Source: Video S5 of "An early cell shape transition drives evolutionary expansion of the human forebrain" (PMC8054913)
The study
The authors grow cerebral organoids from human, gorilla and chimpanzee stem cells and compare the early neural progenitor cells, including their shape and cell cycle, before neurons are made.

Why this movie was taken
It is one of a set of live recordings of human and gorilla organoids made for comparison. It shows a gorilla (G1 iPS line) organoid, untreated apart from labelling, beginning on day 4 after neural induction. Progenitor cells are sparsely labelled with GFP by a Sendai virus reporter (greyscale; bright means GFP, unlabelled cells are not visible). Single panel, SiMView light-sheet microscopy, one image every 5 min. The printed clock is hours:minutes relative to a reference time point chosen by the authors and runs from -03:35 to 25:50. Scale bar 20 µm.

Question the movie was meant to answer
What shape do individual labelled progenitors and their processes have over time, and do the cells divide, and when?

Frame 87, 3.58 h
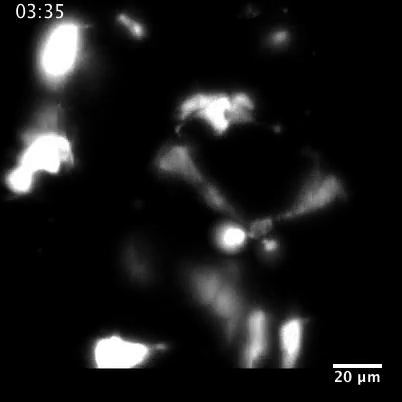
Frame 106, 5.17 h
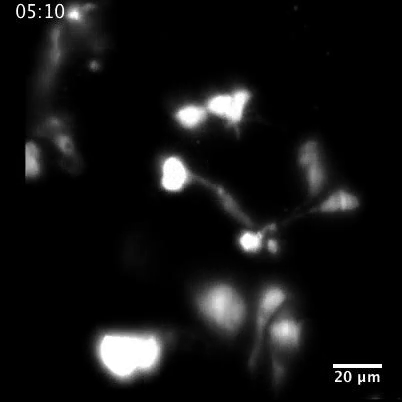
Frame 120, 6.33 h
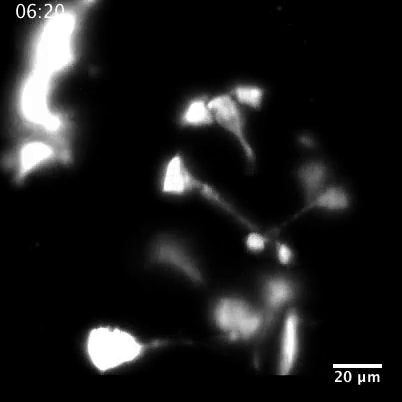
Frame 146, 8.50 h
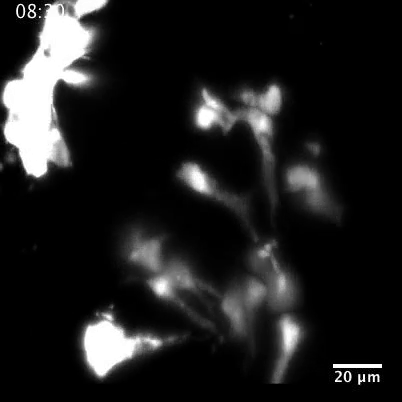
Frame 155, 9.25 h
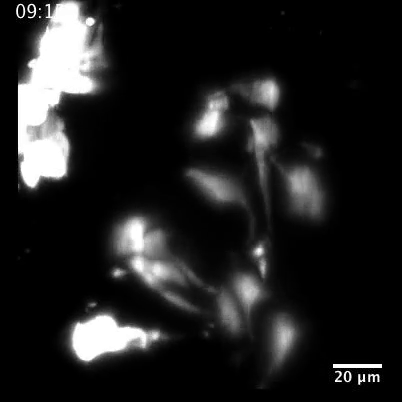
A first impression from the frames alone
An outer progenitor without a visible inward tether appears to grow one down to the presumed apical surface. Seen: at 05:10 the middle trio cell shows no inward process. At 05:35-06:30 a process about 20-25 µm long has a nearly stationary tip. By about 07:20 the tip is roughly 14 µm further in, and by about 08:10 it is close to the meeting point (contact-sheet estimates, roughly 15 µm/h). A pause followed by stepwise advance looks more like growth than a whole process coming into focus at once. Inference: if this cell is the upper daughter of the 00:05 division, which moved outward with no comparable process, it may be rebuilding an apical contact lost at division. Established: regrowth of apical endfeet after oblique division has been reported in early mouse neural progenitors. I am not aware of it being shown live in gorilla organoids.

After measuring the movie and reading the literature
Gorilla brain progenitor appears to regrow inward arm
In one gorilla brain organoid, one progenitor cell, probably the outer daughter of a division, showed no lasting inward arm for about five hours and then extended one about 40 µm in two bursts to near the point where its neighbours' arms meet, where it stayed for nearly 14 hours.

What could not be tested comes first: there is no 3D stack, no junction marker and no 3D lineage here. The claim rests on one cell in one movie, and none of three other movies inspected shows the same prolonged course.

Neural progenitors hold the inner (apical) surface of the young neural epithelium with a thin process. When daughters are stacked along that axis, the outer one may lose its hold. This movie appears to show one gorilla daughter rebuilding it.

At 00:05-00:10 a rounded cell divides radially. The inner daughter soon has a process to the point where neighbouring processes meet. The outer daughter joins two bright cells and shows no lasting inward process, only brief nubs. A sideways process is seen on and off from about 02:20 to 05:55. Meanwhile the corridor to the meeting point shows no signal, although a neighbour's thin process is visible. A thread below detection cannot be excluded.

At 05:05-05:10 an inward spike appears, slightly earlier than the first reader reported. Its tip advances at about 25 µm/h for half an hour, nearly stops for an hour, advances again at about 25 µm/h, then slows near the meeting point at 08:20; total 39 µm after drift correction. Twelve of 39 steps were not forward and one large step is a tracker overshoot, but the two bursts stand out. Tip steps are unrelated to focus changes.

Later, judged by eye, the process persists for nearly 14 h with a terminal knob. The knob lies beside, and slightly short of, the sister's end point, so attachment is not shown. Around 22:25-22:50 a cell, probably this one, rounds up on the process and divides, an interval close to the paper's gorilla mean of 22.1 h.

Source Fig. S3 arrows a daughter before the process appears and the cell bearing it after, which supports the lineage, but the passages read and the legend do not mention regrowth. The cluster is saturated from 03:25 to 04:55, so identity remains inferred.

A day-3 gorilla daughter shows a quicker partial version, a human day-3 daughter tapers inward almost at once, and a human day-4 case is unreadable. No species difference is claimed.

Endfoot regeneration by detached daughters is known in early mouse development (Fujita et al. 2020, unopened; through the review). What is left is one measured example in an ape organoid, worth checking in the original stack.

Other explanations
1. A very thin tether was always there and refilled with cytoplasm. For: cytosolic GFP may miss a fine thread and dark values are clipped. Against: the early tip wanders sideways and is blunt or forked in frames 119-124; a neighbour's thin process is detected. About 20%; every pixel here allows it.

2. The process belongs to another of the three clustered cells. For: saturation in frames 85-103. Against: sideways-process continuity and the authors' arrowheads. About 20%.

3. An existing process tilts or drifts into the imaged plane. For: the display looks like a thin section with focus jumps (frames 109, 135). Against: no blurred precursor, advance in sharp and blurred intervals, no correlation with focus. About 12%.

4. A migrating-cell or neuron-like protrusion. For: earlier sideways process and short-lived nubs show exploratory behaviour; no apical marker. Against: it stops near the shared point, lasts nearly 14 h, and the cell probably divides. About 10%.

These overlap and need not sum to one.

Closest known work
Nearest opened: review PMC7892903 (passages), which reports, citing Fujita et al. 2020 (Nat Cell Biol, mouse; itself not opened), that in the early proliferative stage a daughter detached at division regenerates its apical endfoot, and that this is not seen in neurogenic stages. Same: early stage, inward regrowth by a detached daughter. Left as new: one example in a gorilla organoid, with a measured pause-and-burst course; the preceding sideways process and the likely later division are inferred links. I could not check whether Fujita et al. already describe a similar time course.
PMC8054913 (source, opened): same movie, daughter arrowed, regrowth unremarked.
PMC11479994 (passages): basal-process inheritance and regrowth only.
PMC5356445 (passages): zebrafish non-apical progenitors keeping or losing apical attachment; no regrowth in passages read.
PMC5110243 (abstract only): chimpanzee and human organoid mitosis; no regrowth mentioned.

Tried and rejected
A row-wise top-hat tracker lost the process after frame 111; replaced by a Hessian ridge tracker with overlays, which in turn failed after 144. Focus change as the cause of apparent growth: tested, not supported. Splices: large frame differences only at 86-87 and 119-120, with a 0.2 µm tip step at the latter. A blob at frame 112 splitting the process: rejected, the thin tip stayed beyond it. A gorilla-human difference: dropped, one readable upper daughter or two per species and one human case undecidable. Searches for apical regrowth in ape or human organoids found none, but they match only titles and abstracts.

